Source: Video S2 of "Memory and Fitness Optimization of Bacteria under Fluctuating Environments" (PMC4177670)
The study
The authors grow Escherichia coli in a microfluidic device in which the medium can be changed very quickly, alternate glucose and lactose as the carbon source, and measure growth and lac protein levels over time.

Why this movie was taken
It shows cells during a switch from minimal medium (MOPS) with 0.4% glucose to the same medium with 0.4% lactose. Five growth chambers lie side by side in one field. Each has one closed end and opens at the other into the main flow channel; the open end appears to be at the bottom. Growing cells push their neighbours towards the channel, so the speed of cell movement along the chamber is used as a measure of growth. Cells are seen by fluorescence, in grey; the text does not state the fluorophore for this movie (possibly GFP). The label at top right names the sugar. The clock at top left runs from 02:29 to 05:24, apparently hours:minutes, which would be about 30 s per frame. No scale bar.

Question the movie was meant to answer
Does the growth and movement of the cells change when the sugar is switched, and if so, when and how?

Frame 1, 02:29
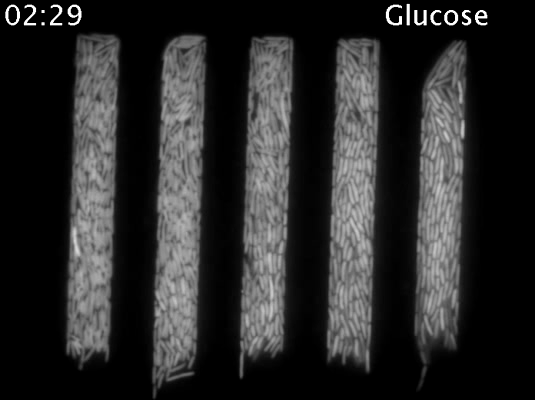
These E. coli are packed into five dead-end colonies that feed on glucose from the flow channel, and each colony's growth can be read from its own motion. Every cell that elongates and divides pushes its neighbours toward the open end, where flow carries off the surplus, so speed near the mouth sums the growth of all the cells behind it.

On glucose, other work shows that the phosphotransferase system imports the sugar while blocking the LacY permease, and LacI keeps the lac operon nearly silent. After the switch, cells will need LacY to import lactose and LacZ to cleave it. The experiment asks whether growth stalls while these proteins are made; proteins left from any earlier lactose exposure could shorten that lag, but this frame cannot reveal that history.

The chambers are now full of rods, many aligned along the chamber axis, especially toward the mouths, and more jumbled at the closed ends. Cells protrude from the mouths, as expected if growth is expelling them, though one frame cannot show speed. Nearly all cells fluoresce on glucose, with a few much brighter; since the fluorophore and its promoter are unstated, I read the signal as marking cells, not lac expression.

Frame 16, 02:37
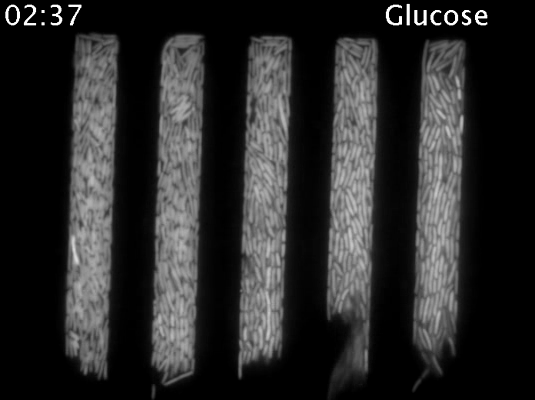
These colonies are still growing on glucose, giving the pre-switch baseline, but they release that growth unevenly. Over about seven minutes the first four colonies move mouthward by roughly 5–7% of their distance from the closed end, against about 3% in the rightmost. In the leftmost chamber a very bright long cell on the side wall creeps toward the mouth, and the front there advances on one side, as expected from growth behind it.

In the rightmost chamber, cells swing into the empty corner at the closed end within about 30 seconds at 02:30, and bright neighbours shift slightly toward that end. No cell grows that fast, so this is probably packed cells giving way under accumulated pressure. Growth therefore does not always push mouthward: cells also move inward where there is free space, which explains this colony's small early advance.

The fourth colony loses its outer plug between 02:35 and 02:37, leaving a blurred plume of cells at its mouth. Flow probably tore off the protruding cells, so the front measures expulsion minus shearing, and interior cells report growth better.

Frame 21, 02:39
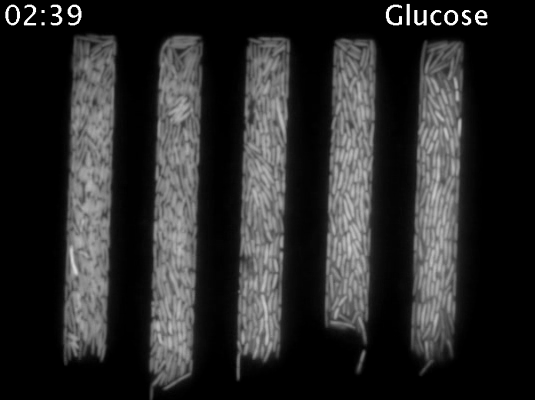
The colonies keep expanding on glucose, and their motion builds up along the chamber as it should if every cell contributes growth. Taken over whole colonies, cells move mouthward by 1–2% of their distance from the closed end in two and a half minutes. If growth is uniform, that is a doubling time of roughly 85–155 minutes, with wide error over so short a time.

The leftmost colony's very bright wall cell goes faster, by about two-fifths of its length, but mainly in two jumps. Alone it would suggest doubling in about 40 minutes, twice as fast as its own colony, so it is probably slipping along the wall after being held back. The bright cluster near the closed end of the second colony barely moves.

The fourth colony's plume vanishes within about 30 seconds, supporting the idea that flow was carrying away loosened cells. Several cells are left lying across the new front, and two trail from one side, with the outer one tilting in the flow. The front behind them then creeps outward.

The leftmost colony also loses protruding cells from one side of its mouth as its opposite edge advances: retreat there reflects shedding, not slower growth.

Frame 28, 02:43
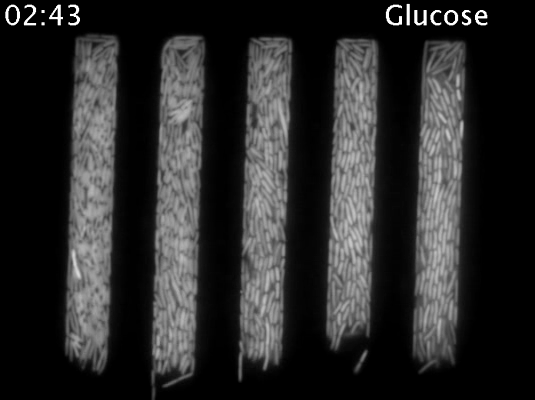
Growth on glucose continues, and the colonies shed the surplus in bursts. The second colony loses its outermost cells within about 30 seconds, leaving one cell lying across a gap outside the mouth. In the fourth, cells lying across the front are swung outward by 02:40; some are gone by 02:41, and the remaining front creeps forward. A long bright cell in the third colony apparently slides from just behind the front row to its edge as cells ahead are lost.

The fourth colony's outermost trailing cell stays in place after losing its link to the front, so it probably adheres to the surface.

The leftmost colony's bright wall cell moves only about an eighth of its length in three and a half minutes, yet cells throughout its colony move mouthward by nearly 3% of their distance from the closed end, about twice its share. The other colonies advance by 2–4%. The wall cell is thus stuck, not slow-growing: wall friction probably holds it between jumps while the column grows past, so growth is better read from many cells together.

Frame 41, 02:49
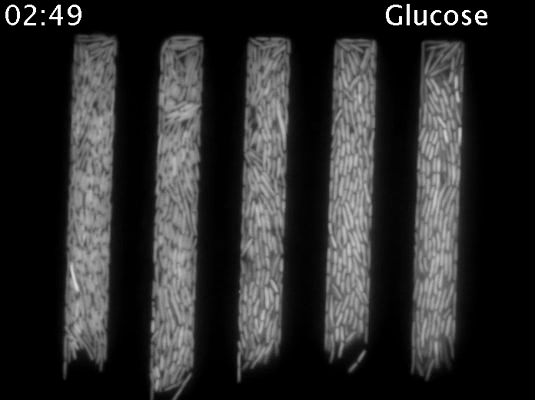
The glucose-fed colonies keep growing, and longer tracking now gives a more useful baseline. Over six and a half minutes all five move mouthward by about 3.5–5% of their distance from the closed end. Averaged over the colonies since 02:37, this implies a doubling time of roughly 100 minutes if growth is uniform. The leftmost colony's bright wall cell speeds up instead, moving over half its length; its own travel since 02:37 would give about 70 minutes, so wall cells still slip ahead of the column. The second colony's front advances too, swinging the cell across its mouth toward the flow.

Near that colony's closed end, the bright cluster turns steadily from oblique to nearly crosswise. The cells probably rotate under their neighbours' growth pressure, which turns part of the expansion into reorientation rather than mouthward speed.

Shedding continues: the leftmost colony loses cells from one side of its mouth by 02:45, and the third loses its long protruding cells by about 02:47. The stranded cell outside the fourth colony stays put and now shows a clear midcell gap, probably a division finishing.

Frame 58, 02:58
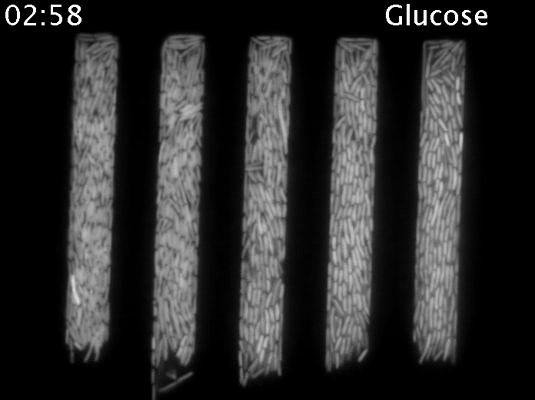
These colonies are still on glucose, and they turn growth into movement by sticking and slipping. In the third colony, the bright cells near the mouth creep until about 02:56, then slide roughly a cell length within two minutes, just after the outermost cells are lost. As this mouthward block slides, cells farther back on one side wall appear turned crosswise. Growth cannot accelerate that abruptly; more likely, accumulated pressure overcame wall friction or jamming, and cells swung into the space left behind.

The leftmost colony's bright wall cell slows after 02:52, advancing only about half its length in nine minutes. Its colony does not slow: cells along the chamber move mouthward by 7–8% of their distance from the closed end, among the fastest of the five, which range from about 4 to 7.5%. The colonies together therefore still double in roughly 100 minutes if growth is uniform, while single wall cells record friction as well as growth.

The second colony abruptly sheds much of its front by 02:58, leaving a file along the wall. Outside the fourth, one half of the stranded cell apparently is gone by 02:53, leaving the other by the front, consistent with completed division.

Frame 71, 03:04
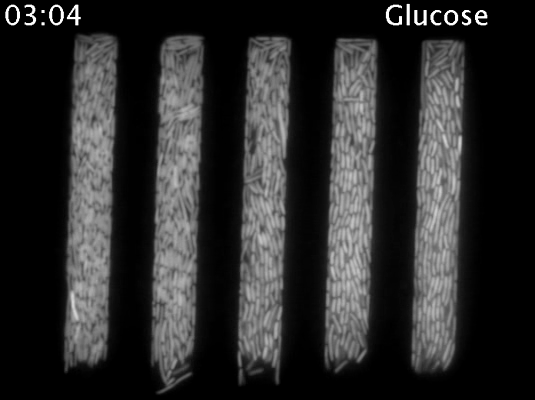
The colonies are still growing steadily on glucose, moving mouthward by about 3.5–6% of their distance from the closed end in six and a half minutes. If growth is uniform, this averages to a doubling time of roughly 95 minutes, much as before. The leftmost colony's bright wall cell picks up again, moving just over half its length; averaged since 02:37, its travel gives about 85 minutes, so averaging out its jumps brings it close to its colony.

In the third colony, the bright block reaches the mouth and its central cells are lost by 03:02, while files along both side walls stay. Wall friction or adhesion probably shields those files from the flow. Farther back, the crosswise cells on the side wall tilt toward the chamber axis, probably sheared round as their neighbours stream past.

The second colony refills the gap behind its crosswise cell and loses its protruding wall file by 03:03. Cells at the rightmost colony's closed end rearrange around 03:03–03:04, probably another release of packing pressure, since growth would be more gradual.

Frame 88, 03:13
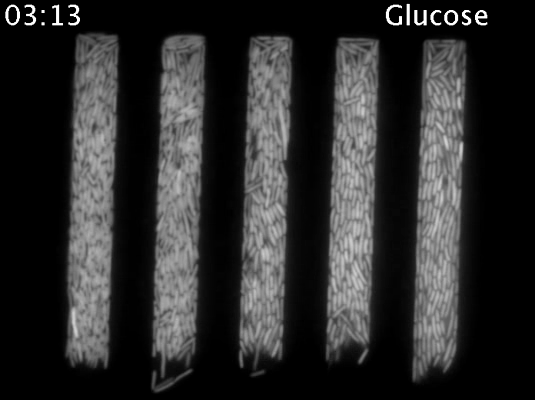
The colonies are still growing on glucose, and tracked cells and whole colonies now agree. Over nine minutes, the leftmost colony's bright wall cell, the third colony's crosswise wall cells and bright mid-chamber cells, and a bright wall cell in the rightmost colony all move mouthward by about 6–7% of their distance from the closed end; the colonies as wholes move 4.5–7%. Displacement rising with distance is what uniform growth predicts. It implies a doubling time of roughly 80–135 minutes, about 110 on average. Cells nearest the closed end move proportionally less in the second and rightmost colonies, though not in the leftmost, perhaps because growth there goes partly into reorientation or is held by jamming.

The third colony loses one exposed wall file by 03:06, so any shielding at the wall was temporary. In the fourth, the mouth hollows between 03:08 and 03:13 while cells behind swing obliquely, probably buckling into the vacated space. The second colony's crosswise cells stay put after losing contact with the front, which suggests surface adhesion.

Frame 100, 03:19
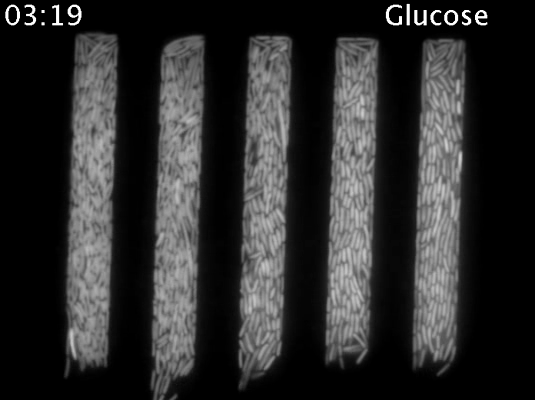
The colonies keep growing on glucose, but they release that growth unevenly. In six minutes, the leftmost colony's bright wall cell and the rightmost colony's bright wall cell move mouthward by about 6–8% of their distance from the closed end, against nearly 5% for the third colony's crosswise cells. The rightmost colony as a whole advances only about 3%, so its wall cell is sliding past its neighbours rather than reporting their growth. Averaged over all five colonies, the advance is close to 5%, a doubling time of roughly 85–90 minutes if growth is uniform.

The second colony shows how slip can inflate such readings. Between 03:17 and 03:18 its front jumps forward as cells at the closed end tilt and open an empty corner. Probably the packed column slid as a block, faster than growth could fill behind it.

That colony's outer crosswise cells were displaced outward by 03:16, so any adhesion I inferred was weak. In the third colony, a cell turns crosswise along one wall and front cells splay, suggesting buckling under compression. The fourth colony refills its hollow mouth by about 03:16, while the rightmost sheds one side of its front.

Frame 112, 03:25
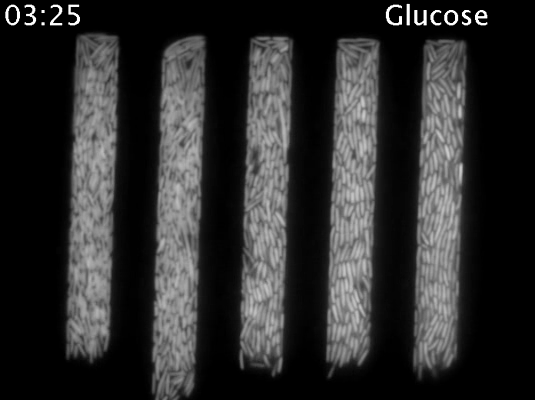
The colonies still grow on glucose, and losing cells at their mouths seems to relieve compression farther back. The third colony sheds its splayed outer cells by 03:21. Over the same minutes, a crosswise cell along its wall swings toward the chamber axis, which fits my buckling idea: once the plug is gone, neighbours can slide forward and shear that cell round.

The leftmost colony loses its bright wall cell between 03:20 and 03:21, ending that growth record; its remaining slanted front is cut back by 03:25. The fourth loses its crosswise cells by 03:21, and cells behind soon refill the mouth.

In six minutes, the rightmost colony's bright wall cell advances by roughly 9% of its distance from the closed end, against about 5% for the third colony's remaining oblique wall cells, so slip probably still distorts single-cell estimates. The second colony's empty corner persists, and a small gap appears beside the tilted cells, suggesting that growth there has not yet replaced the displaced column.

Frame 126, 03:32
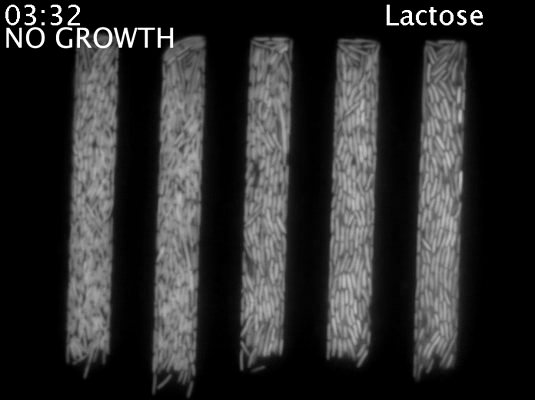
The cells have now lost their glucose, and their expansion halts almost at once. The label changes to lactose at 03:30 and to "no growth" at 03:31. In every colony the mouthward movement, still at its usual glucose pace until 03:30, falls nearly to zero within about a minute. In the study's dye-exchange movie, dye clears from such chambers, apparently cell-free, within about ten seconds, so glucose probably vanished from all five almost together. In other work, glucose-grown E. coli moved abruptly to carbon-free medium also stop elongating immediately (PMC13639054).

Before the switch, growth continued: the fourth colony lost mouth cells by 03:26 and largely refilled the gap by 03:29, when the third shed part of its front. The second colony's outer crosswise cells disappear around the switch, which is shedding rather than shrinkage, possibly helped by a flow disturbance. A detached cell outside the third colony stays put, probably stuck to the surface.

A prompt stop suggests too little LacY and LacZ to replace glucose-fuelled metabolism. From other work, losing glucose relieves the block on LacY and raises cAMP, but full lac induction still needs some lactose to enter and be converted to allolactose, which inactivates LacI. Fluorescence drops by 6–7% in all colonies at the switch. A pH or energy change is possible, but so is a change in lighting, and it says nothing about induction.

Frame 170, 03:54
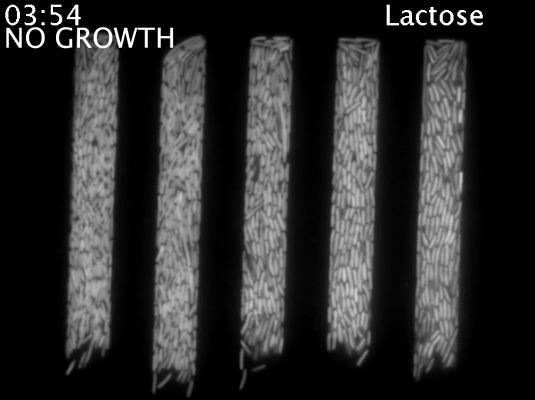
The cells have now arrested together: for 22 minutes on lactose, no colony shows sustained mouthward movement, whereas the average glucose rate predicts roughly 15% expansion. Gaps among the third colony's cells persist, and the ragged mouths are not refilled as they were within minutes on glucose.

Four of the five colonies even draw back by about 1–2% of their distance from the closed end; only the second stays level. The third colony retreats mostly in the first few minutes, but the fourth does so gradually and in proportion along its whole length, near the closed end as well as at the mouth. That pattern favours slight shrinkage of cells throughout over local repacking, though relaxation of packing pressure or a small osmotic difference between media could contribute. Changes at the mouths of the leftmost and third colonies come mostly before 03:39, when a few loose cells are displaced, probably by flow.

With every colony stalled, most cells probably lack enough LacY and LacZ to use lactose, and with little carbon coming in they must make these proteins from scarce reserves. A few cells could already be inducing unseen, since their growth would barely move a packed colony.

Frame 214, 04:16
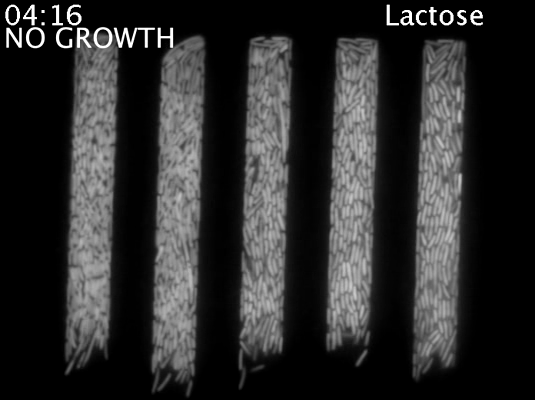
The cells remain starved of usable carbon, and the arrest now lasts about 45 minutes, nearly half a glucose doubling time. Bright wall cells in the second and rightmost colonies and the third colony's oblique cells and gap hardly move over 22 minutes, when glucose growth would have carried them roughly 15% farther from the closed end. The fourth colony instead keeps drawing back, by about 2%, and the leftmost by about 1%, as expected if starved cells are still shrinking slightly.

In other work, induced E. coli begin making LacZ within minutes, so transcription and translation alone cannot easily explain this wait. Single-cell work on the same sugar shift found restarts spread from almost no delay to hundreds of minutes, tracking when each cell's lac operon switched on (PMC3640066). Probably most cells here also started with too little LacY and LacZ to generate inducer, and starvation slows their synthesis.

Only mouths change clearly. The fourth colony fills its ragged front by 03:57–04:01, then loses cells and hollows from about 04:08, with a crosswise cell in the notch by 04:16. Since that colony was contracting, local loosening and flow are likelier causes than growth. The leftmost colony's front cells bunch and protrude by 04:16, which could have the same cause, but a few early growers remain possible.

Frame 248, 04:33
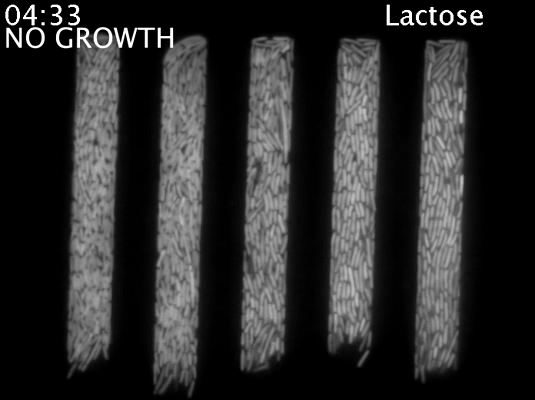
Some of these cells are growing again: from about 04:19, less than an hour after losing glucose, slow mouthward movement returns and persists. Over 17 minutes the leftmost and third colonies move by about 2.5–3% of their distance from the closed end, the second by about 1.5%, and the fourth and rightmost by about 1%; all had been level or drawing back. Glucose growth would have given roughly 12%, so the pace is only a tenth to a quarter of the earlier one. The authors' "no growth" label is still on, so these movements lie below what they counted as growth.

In the second colony, a wall cell moves mostly after 04:24, while the rightmost colony's bright wall cells move 1% or less. One shift this small could be slippage, but movement in all five, following contraction, makes growth the likelier cause. Either a few cells grow well or many grow very slowly.

Mouths give weaker support. The third colony's front reaches the cell lying outside it, as its trailing wall file is lost by 04:33, and the rightmost fills its hollow, but the fourth stays notched after losing its crosswise cell.

Probably cells that happen to have more LacY and LacZ make allolactose and induce first, while most wait.

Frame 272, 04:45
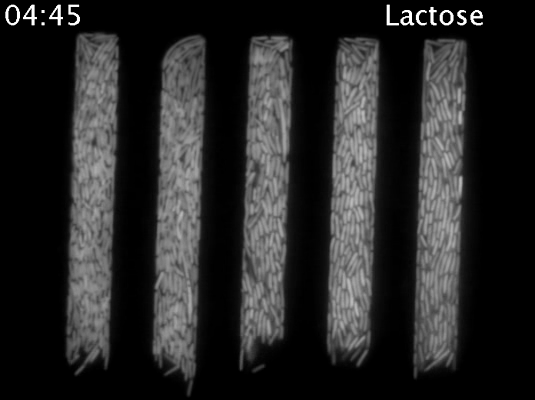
Growth is now strengthening about 70 minutes after the glucose was lost, and the authors drop their "no growth" label at 04:42. Every colony advances over these 12 minutes: the leftmost, third and fourth by about 3–3.5% of their distance from the closed end, the rightmost by about 2.5%, at roughly a third to half of the glucose pace. The rightmost colony's bright wall cells scarcely move, so wall friction probably holds them while neighbours grow past.

The second colony looks faster than it is growing. Its tracked bright cells barely move until about 04:37, jump forward within about three minutes, and by 04:45 have gone roughly 7–9% farther out. The empty corner at its closed end widens over the same minutes, so the packed column has partly slid as a block. Probably new growth raised the pressure until wall friction yielded.

The fourth colony refills its notched mouth. The third colony's front is torn back by 04:45, which is shedding, not arrest.

Probably enough cells now have LacY and LacZ to feed on lactose, helped by the lac feedback in which imported lactose yields inducer for more permease. The slow movement since 04:19 was probably its beginning.

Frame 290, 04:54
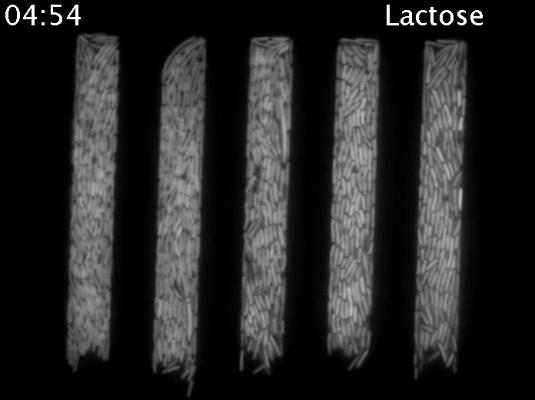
The cells are growing on lactose in more of the colonies now, though recovery is still uneven. Over nine minutes the leftmost colony advances steadily by nearly 8% of its distance from the closed end, a pace like that on glucose. The second colony's tracked cells move 8–10%, but the corner at its closed end is wider again, so part is block slip. The spreading of its cells relative to one another suggests doubling in roughly 100 minutes, within the glucose range.

The rightmost colony, the slowest to move at 04:45, catches up: it advances about 6% and its bright wall cells travel somewhat farther, much of it abruptly between 04:52 and 04:54, as cells near its mouth splay and turn oblique. This supports my suspicion that friction was hiding growth there, with accumulated pressure released as a slip.

The third colony rebuilds its torn front up to the detached cell, while cells farther back move less, by 2–4%. In the fourth, deep cells barely shift and mouthward cells gain only about 3%, so its earlier refilled notch was weak evidence of recovery. Probably lac induction differs among cells and colonies, but jamming could produce some of this variation.

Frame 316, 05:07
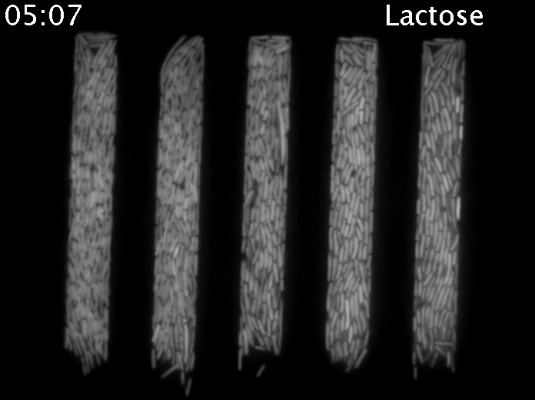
The cells are now expanding on lactose in all five colonies, but the fourth still lags. Over 13 minutes, the leftmost, second, third and rightmost colonies move mouthward by about 7.5–9% of their distance from the closed end, while the fourth gains about 5%. If growth is uniform, the faster colonies double in roughly 105–125 minutes. That overlaps the glucose range, and does not show which sugar supports faster growth.

At the second colony's closed end, where a corner has stood empty since about 03:18, a slender cell is peeling away from its neighbours by 04:58 and pokes farther into the space by 05:05, probably pushed by growing neighbours. In the leftmost colony a dark gap opens just inside the closed end by about 05:00 and persists. Cells there probably slide mouthward faster than the innermost ones can fill in behind, so part of that colony's advance may be slip.

The leftmost and fourth colonies fill their notched mouths. The third's front bulges by 05:02, then is torn back by 05:07. This resumed cycle of refilling and shedding suggests most colonies hold many lactose-fed cells; the fourth may contain fewer induced cells, or be more tightly jammed.

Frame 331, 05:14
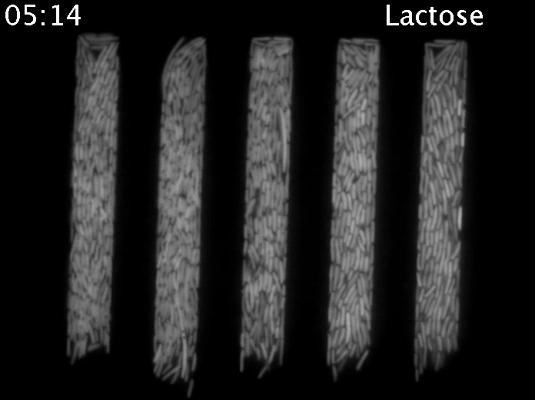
The cells keep expanding on lactose, and the difference between colonies is narrowing. In seven minutes the five colonies move mouthward by about 3.5–5.5% of their distance from the closed end: the leftmost and second by about 5%, the third and fourth by about 4%, and the rightmost a little less, though its wall cells gain about 5%. If growth is uniform, 4–5% means doubling in roughly 95–130 minutes, near the range seen on glucose. The second colony slows until about 05:11 and then speeds up again, and the fourth speeds up too. Such swings within minutes look more like jamming and release than changes in metabolism, and may explain much of the fourth's lag, although late induction there remains possible.

The second and third colonies advance up to the cells lying outside their mouths. The leftmost sheds its pointed front, partly refills by 05:12, then is cut back again, leaving a crosswise cell by 05:14. The fourth loses its bulging front around 05:10, and the rightmost loses its crosswise mouth cell. Renewed growth is again supplying surplus cells to the flow.

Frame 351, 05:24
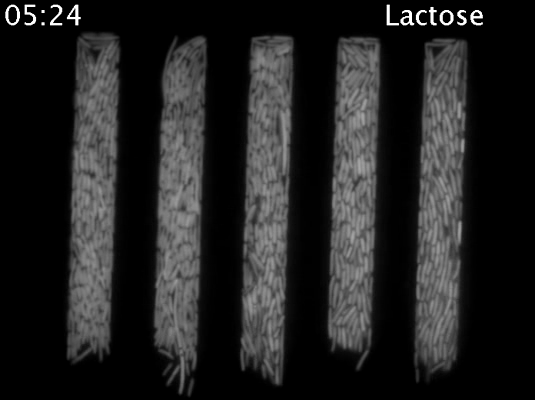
These cells are still growing on lactose as the movie ends. In ten minutes the second and rightmost colonies move mouthward by about 7–7.5% of their distance from the closed end, implying doubling in roughly 95–100 minutes, within the glucose range; the others gain about 5–6%. The fourth now moves nearly as fast as the rest, although its deep cells gain less than 4%. The second colony's slender cell keeps leaning away from its neighbours at the closed end, as it has done gradually, and gaps inside the closed ends of the leftmost and rightmost colonies persist, so columns still slide as well as grow.

The third colony's cells arch around a side-wall pocket, probably buckling under compression while one wall file advances past the mouth. The fourth sheds most of its front between 05:21 and 05:23, which is loss to flow, not arrest.

The switch therefore stopped expansion almost at once for about 50 minutes; slow growth then strengthened from about 04:40 to near its former rate, unevenly. LacY and LacZ accumulation probably explains the recovery, but nothing here measures those proteins. Fluorescence has meanwhile faded by about a fifth in every colony since just after 04:00. Dilution by growth may contribute, but the fading began before movement returned, so lower synthesis, bleaching or lighting could too.

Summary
These *E. coli* grow as packed colonies in dead-end chambers, and each cell's growth adds to the outward movement of the cells nearer the mouth, where flow strips off the surplus. From 02:29 to about 03:29 they grew on glucose. Single cells jumped and stalled because of packing and friction, but each colony as a whole moved steadily, implying doubling in roughly 85–125 minutes if growth is uniform.

When lactose arrived at 03:30, expansion stopped in every colony within about a minute, and four of the five then drew back by 1–2%. Slow movement returned from about 04:19 and strengthened after about 04:40. The leftmost and second colonies were moving at near the glucose pace by 04:54, followed by the rightmost and third; all five were clearly expanding by 05:07, the fourth slowest. From 04:45 to 05:24 the colonies' movement implies doubling in roughly 90–160 minutes.

The cells probably held too little LacY and LacZ to use lactose at first, and made them slowly while starved. The movie shows the pause and recovery, but not these proteins.

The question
Yes, cell movement and, by inference, growth change. Both stop together within about a minute of the switch at 03:30, stay at or just below zero for about 50 minutes, creep for another 20, and then climb toward the earlier pace, unevenly among colonies. The authors' "no growth" label spans about 70 minutes (03:31–04:42); the cells support it independently up to about 04:19, after which growth is slow rather than absent. The movie answers only partly when individual cells restart and whether final growth rates differ, because jamming, slip and shedding blur both. The second and rightmost colonies regain their glucose pace, while the third and especially the fourth stay slower. The arrest shows from 03:32 through 03:54 and 04:16, the slow start at 04:33, and recovery from 04:45 to 05:24.

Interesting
1. During starvation every colony but the second drew back slightly, the fourth by about 2% in each of two 22-minute spans and in proportion along its length. The cells may shrink as carbon runs out, or as osmolarity changes with the medium. Confidence in the retreat is fair, in its cause low, since pressure release could contribute. Measure cell lengths and widths, and switch osmolarity without removing carbon.

2. Colonies in the same medium recovered at different rates, with the fourth lagging. Lac induction may differ among cells because their starting LacY and LacZ differ; in other work single-cell restarts after this shift spread over hundreds of minutes (PMC3640066). I am confident of the uneven movement, but not of its cause, since friction can hide growth. Track single-cell elongation with a LacZ or LacY reporter, and compare cells pre-exposed to lactose.

3. Growth was released as slips, buckling and crosswise turns. The second colony left an empty corner from about 03:18, which widened as it restarted on lactose. Compression probably builds until friction yields. I am fairly confident of the slipping, less so of the stored pressure. Vary wall coating and chamber width, and measure force with deformable walls.

4. Fluorescence dropped by 6–7% at the switch and faded by about a fifth from just after 04:00 to the end, in every colony. Changed synthesis, dilution or cell pH might do this, but so might bleaching or lighting. Image a fluorescent reference beside the cells.

